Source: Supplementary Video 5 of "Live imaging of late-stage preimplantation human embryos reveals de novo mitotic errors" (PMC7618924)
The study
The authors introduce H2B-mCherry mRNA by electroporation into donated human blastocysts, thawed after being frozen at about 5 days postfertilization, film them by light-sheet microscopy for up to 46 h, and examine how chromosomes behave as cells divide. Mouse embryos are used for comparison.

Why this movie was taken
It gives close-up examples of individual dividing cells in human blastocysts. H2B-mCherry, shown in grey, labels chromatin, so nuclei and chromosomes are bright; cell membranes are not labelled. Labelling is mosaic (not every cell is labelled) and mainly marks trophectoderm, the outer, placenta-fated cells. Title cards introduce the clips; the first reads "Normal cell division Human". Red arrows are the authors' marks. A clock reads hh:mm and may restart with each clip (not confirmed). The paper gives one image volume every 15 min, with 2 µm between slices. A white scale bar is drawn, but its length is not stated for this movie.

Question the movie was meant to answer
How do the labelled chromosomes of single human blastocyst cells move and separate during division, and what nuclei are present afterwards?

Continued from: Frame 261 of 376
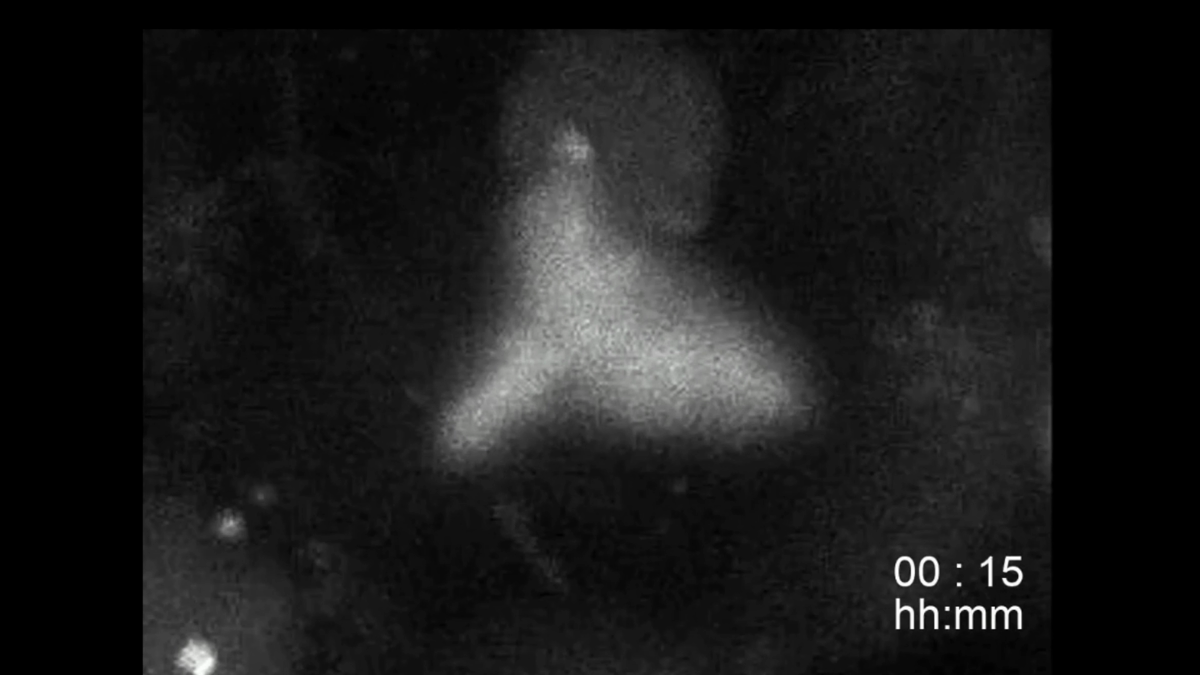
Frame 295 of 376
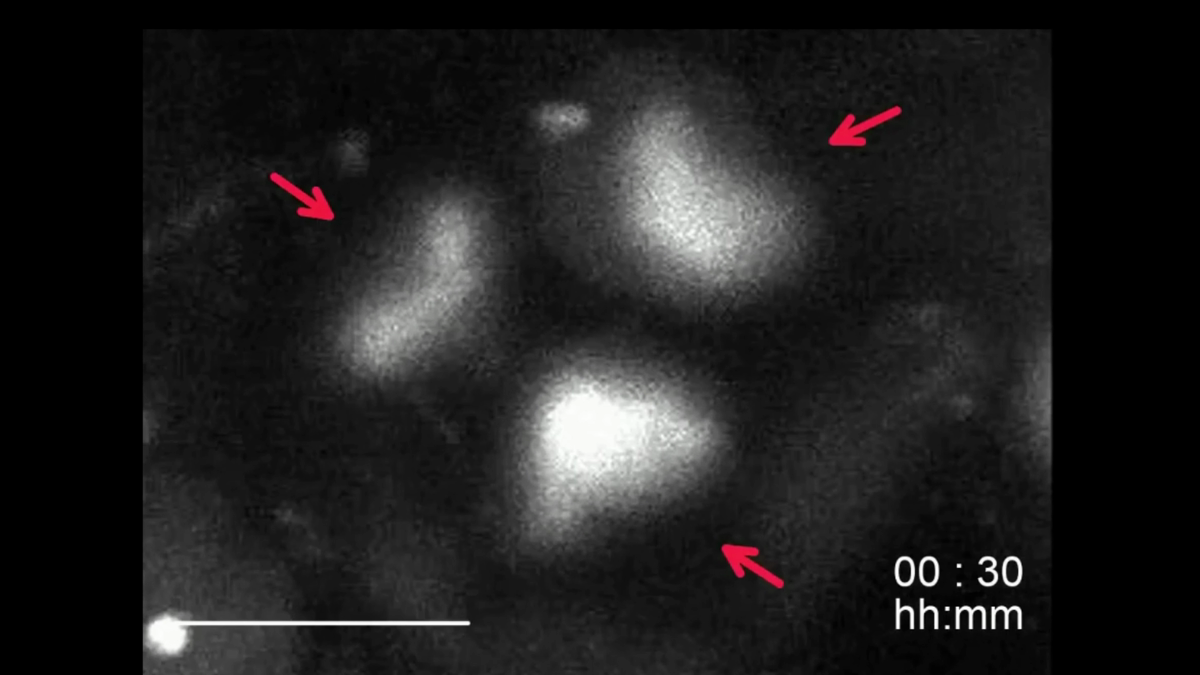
The arrowed cell has entered a three-way anaphase: its branched plate has split into three H2B-mCherry sets, so a bent bipolar plate is now effectively ruled out. Each set is bent, with its corner toward the old junction and its limbs opening outward, and each lies in a wedge between two former arms. That is what a tripolar spindle should produce, each pole drawing sister chromatids from its two neighbouring plates.

APC/C and separase have presumably acted within this 15-minute step, so the checkpoint did not hold the cell for long after the branched plate was first seen. Attachment between any two of three poles can satisfy it, but multipolar cancer cells can also slip past it with some sister chromatids unseparated (PMC2289843), and H2B cannot tell these apart. The sets carry roughly one fifth, one third and just under half of the summed signal, the lowest most although it is partly saturated. Chromosome shares are therefore probably unequal, but even the two normal sets differed about 1.3-fold in bright area. Three such sets would probably be aneuploid.

No bridge is visible. The compact body near the third arm's former tip joined no set; it could be a left-behind chromosome or an unrelated fragment. Nuclei have not visibly re-formed, and cytokinesis is unseen.

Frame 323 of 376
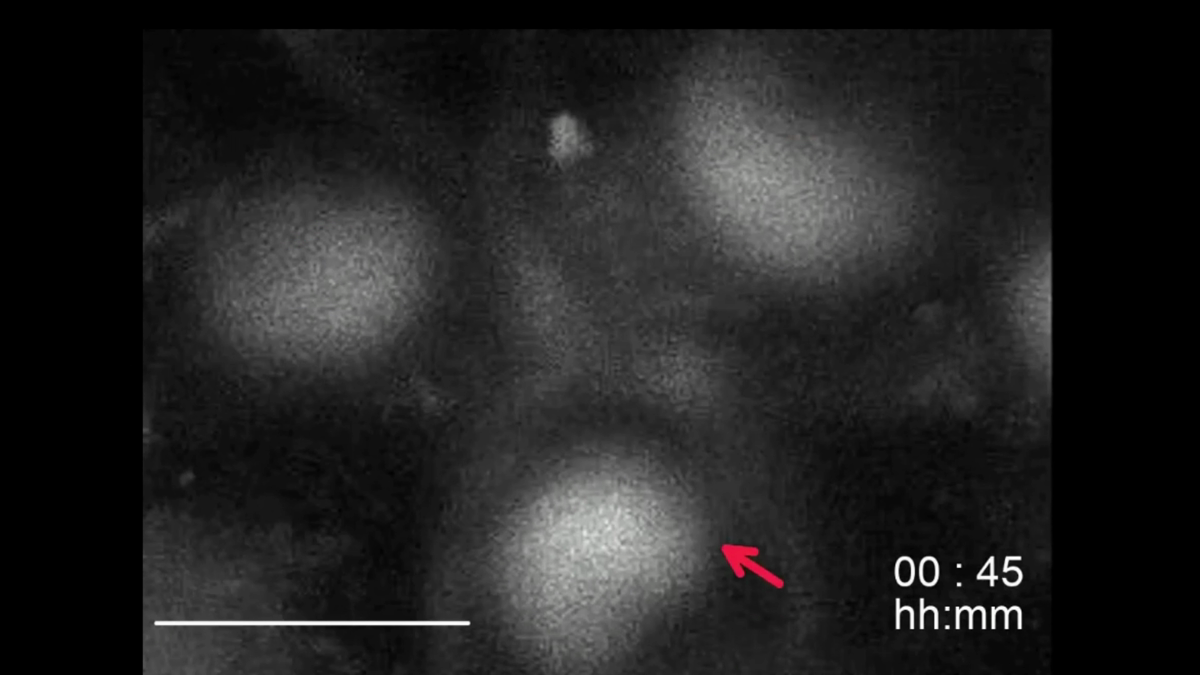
The three-way division has produced three separate nuclei, so the tripolar anaphase did not collapse back into one or two. Each bent, condensed set has become a larger, dimmer, smooth-edged body with fairly even H2B-mCherry within 15 minutes. CDK1 activity has presumably fallen, letting the chromatin decondense and the envelope re-form, as in the normal division, so the abnormal geometry did not visibly block mitotic exit. The nuclei also lie about 1.6 times farther apart, suggesting continued spindle elongation or separation of daughter cells; whether furrows made three cells is unseen.

If the unlabelled bar is also 20 µm, each nucleus covers about 85–100 µm², against 120 µm² for the normal daughter at the same stage. Somewhat smaller nuclei would fit one replicated genome shared three ways, though flattening and overlap could also change area. Their chromosome numbers are probably unbalanced, but H2B cannot count them. The upper nucleus is elongated, perhaps a trace of its bent set or overlap with the dim interphase nucleus. Faint patches between the three could be lagging chromatin, cytoplasmic H2B or out-of-focus nuclei, since the raised background makes them uncertain.

The compact body stayed compact and almost in place as its nearest nucleus moved away, which favours an unrelated fragment, though not decisively.

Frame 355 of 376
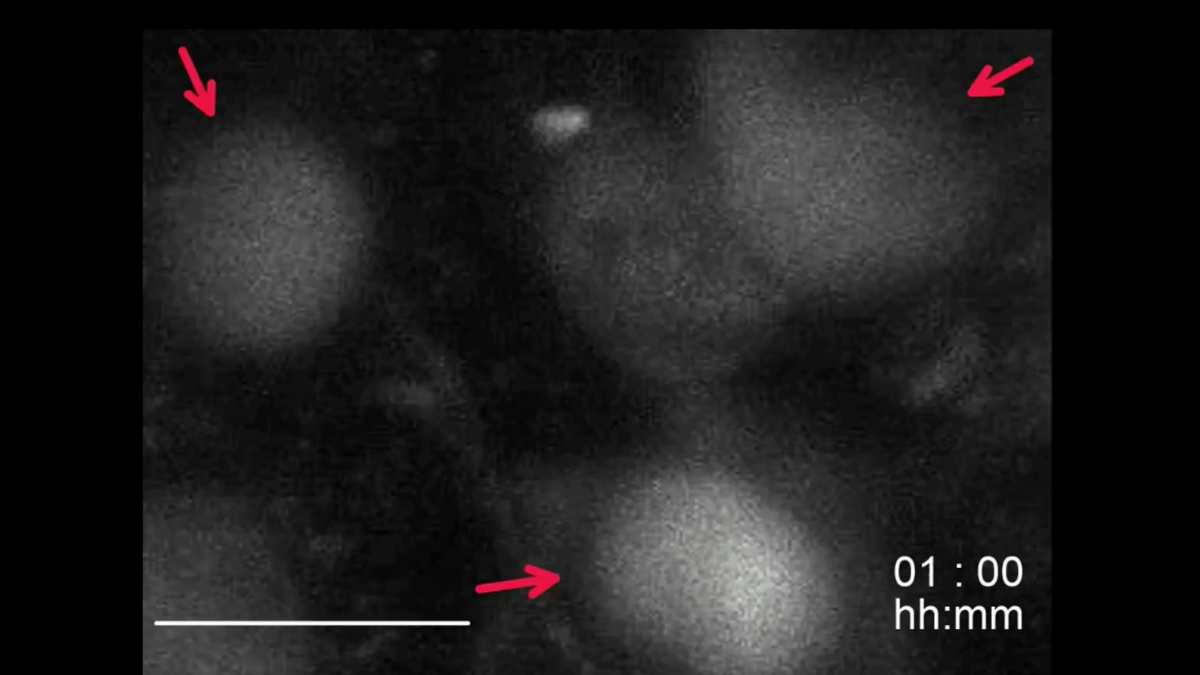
The tripolar division ends with three separate nuclei that persist 15 minutes later, and the authors now arrow each of them. Chromatin is probably still decondensing as import swells the nuclei: the left one has become rounder and the upper right one broader, and their H2B-mCherry has dimmed. The lowest nucleus stays brightest and, as in the two earlier volumes, gives about 1.4 to 2 times the left one's summed signal even though the view cuts off its edge. A larger chromosome share is therefore likelier than slower decondensation alone, but focus and depth could contribute. The left nucleus has moved away from the other two, whose spacing barely changed, so separate cells are plausible, but a shared cytoplasm cannot be excluded without a membrane marker.

The faint patches between the nuclei have mostly gone, arguing against substantial lagging chromatin. The dim rounded body overlapping the upper right daughter is probably the earlier interphase neighbour, not a fourth product. The compact body has hardly moved and again lies at that neighbour's edge, as it did at 00:00, so it could be the neighbour's micronucleus or an unrelated fragment. Whether these probably aneuploid nuclei survive is not shown.

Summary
Human blastocyst cells must give each daughter one complete chromosome set. A bipolar spindle normally does this by holding all chromosomes on one plate until sister chromatids can separate. H2B-mCherry showed two outcomes.

In the first clip, a smooth interphase nucleus (00:00) condensed into a lobed, prometaphase-like mass (00:15) and formed a single plate (00:30). It then split into two similar sets (00:45), and smooth nuclei had re-formed by 01:00. In this clip each image appears a few frames before its caption changes, so these times use the caption that each image reaches while it is held.

In the second clip, the cell was already in mitosis at 00:00 with a branched plate, clearly three-armed at 00:15. It split into three sets by 00:30, which became three nuclei by 00:45, and these persisted at 01:00. Three spindle poles best explain this, although the spindle is unseen. Anaphase movement, chromatin decondensation and nuclear reassembly therefore went ahead despite abnormal geometry; whether every sister pair separated is not reported by H2B. Aneuploidy is probable but unmeasured, and cytokinesis and later cell fate were not shown.

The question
The movie answers the question clearly for overall chromosome movement, but only partly for the nuclei and their contents. In the normal cell, chromosomes condensed (frame 83), aligned (105), separated into two sets (121) and gave two nuclei (135, 155). One daughter overlapped an interphase neighbour, so a micronucleus there cannot be excluded. In the other cell, chromosomes formed three joined plates (261), moved apart in three directions (295) and gave three nuclei (323, 355). No clear lagging chromosome or bridge appeared in either cell, but 15-minute sampling, blur and saturation could hide one. H2B cannot count chromosomes or show cell boundaries, and two examples give no error rate.

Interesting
1. The three sets probably took unequal shares: the lowest gave about 1.4 to 2 times the left one's summed H2B signal in all three volumes, against about 1.3-fold in bright area between the two normal sets. In tripolar cancer cells, daughters receive 18–46% of the DNA (PMC2289843). Nuclear size does not settle how much DNA the mother held. If both bars are 20 µm, as the matching wide-field scales suggest, the nuclei first covered about 85–100 µm² against 120 µm² for a normal daughter, which fits one genome split three ways; the left one later reached about 110 µm². Extra DNA and centrosomes after failed cytokinesis remain possible. Confidence is low, since flattening, focus and overlap alter both measures. Tests: measure nuclear volume and DNA content, label centrioles, and track the mother through her previous division.

2. The branched plate entered anaphase within about 30 minutes of first being seen. It may have satisfied the checkpoint or slipped past it. In HEK293 cells, metaphase lasted 34 minutes on average in bipolar divisions and 91 in multipolar ones, and multipolar cancer cells could exit with MAD2 still on chromosomes (PMC2289843). This cell's earlier mitotic time is unknown, so a long arrest before the clip cannot be excluded. Tests: image from mitotic entry every minute or two with tubulin and a checkpoint reporter such as MAD2, alongside normal cells.

3. A compact H2B-positive body near the third arm's tip stayed condensed, hardly moved and joined no daughter. It could be an apoptotic fragment, the neighbour's micronucleus or a lost chromosome; I cannot choose. Tests: trace it back before mitosis, then stain for centromeres, lamin and cleaved caspase-3.

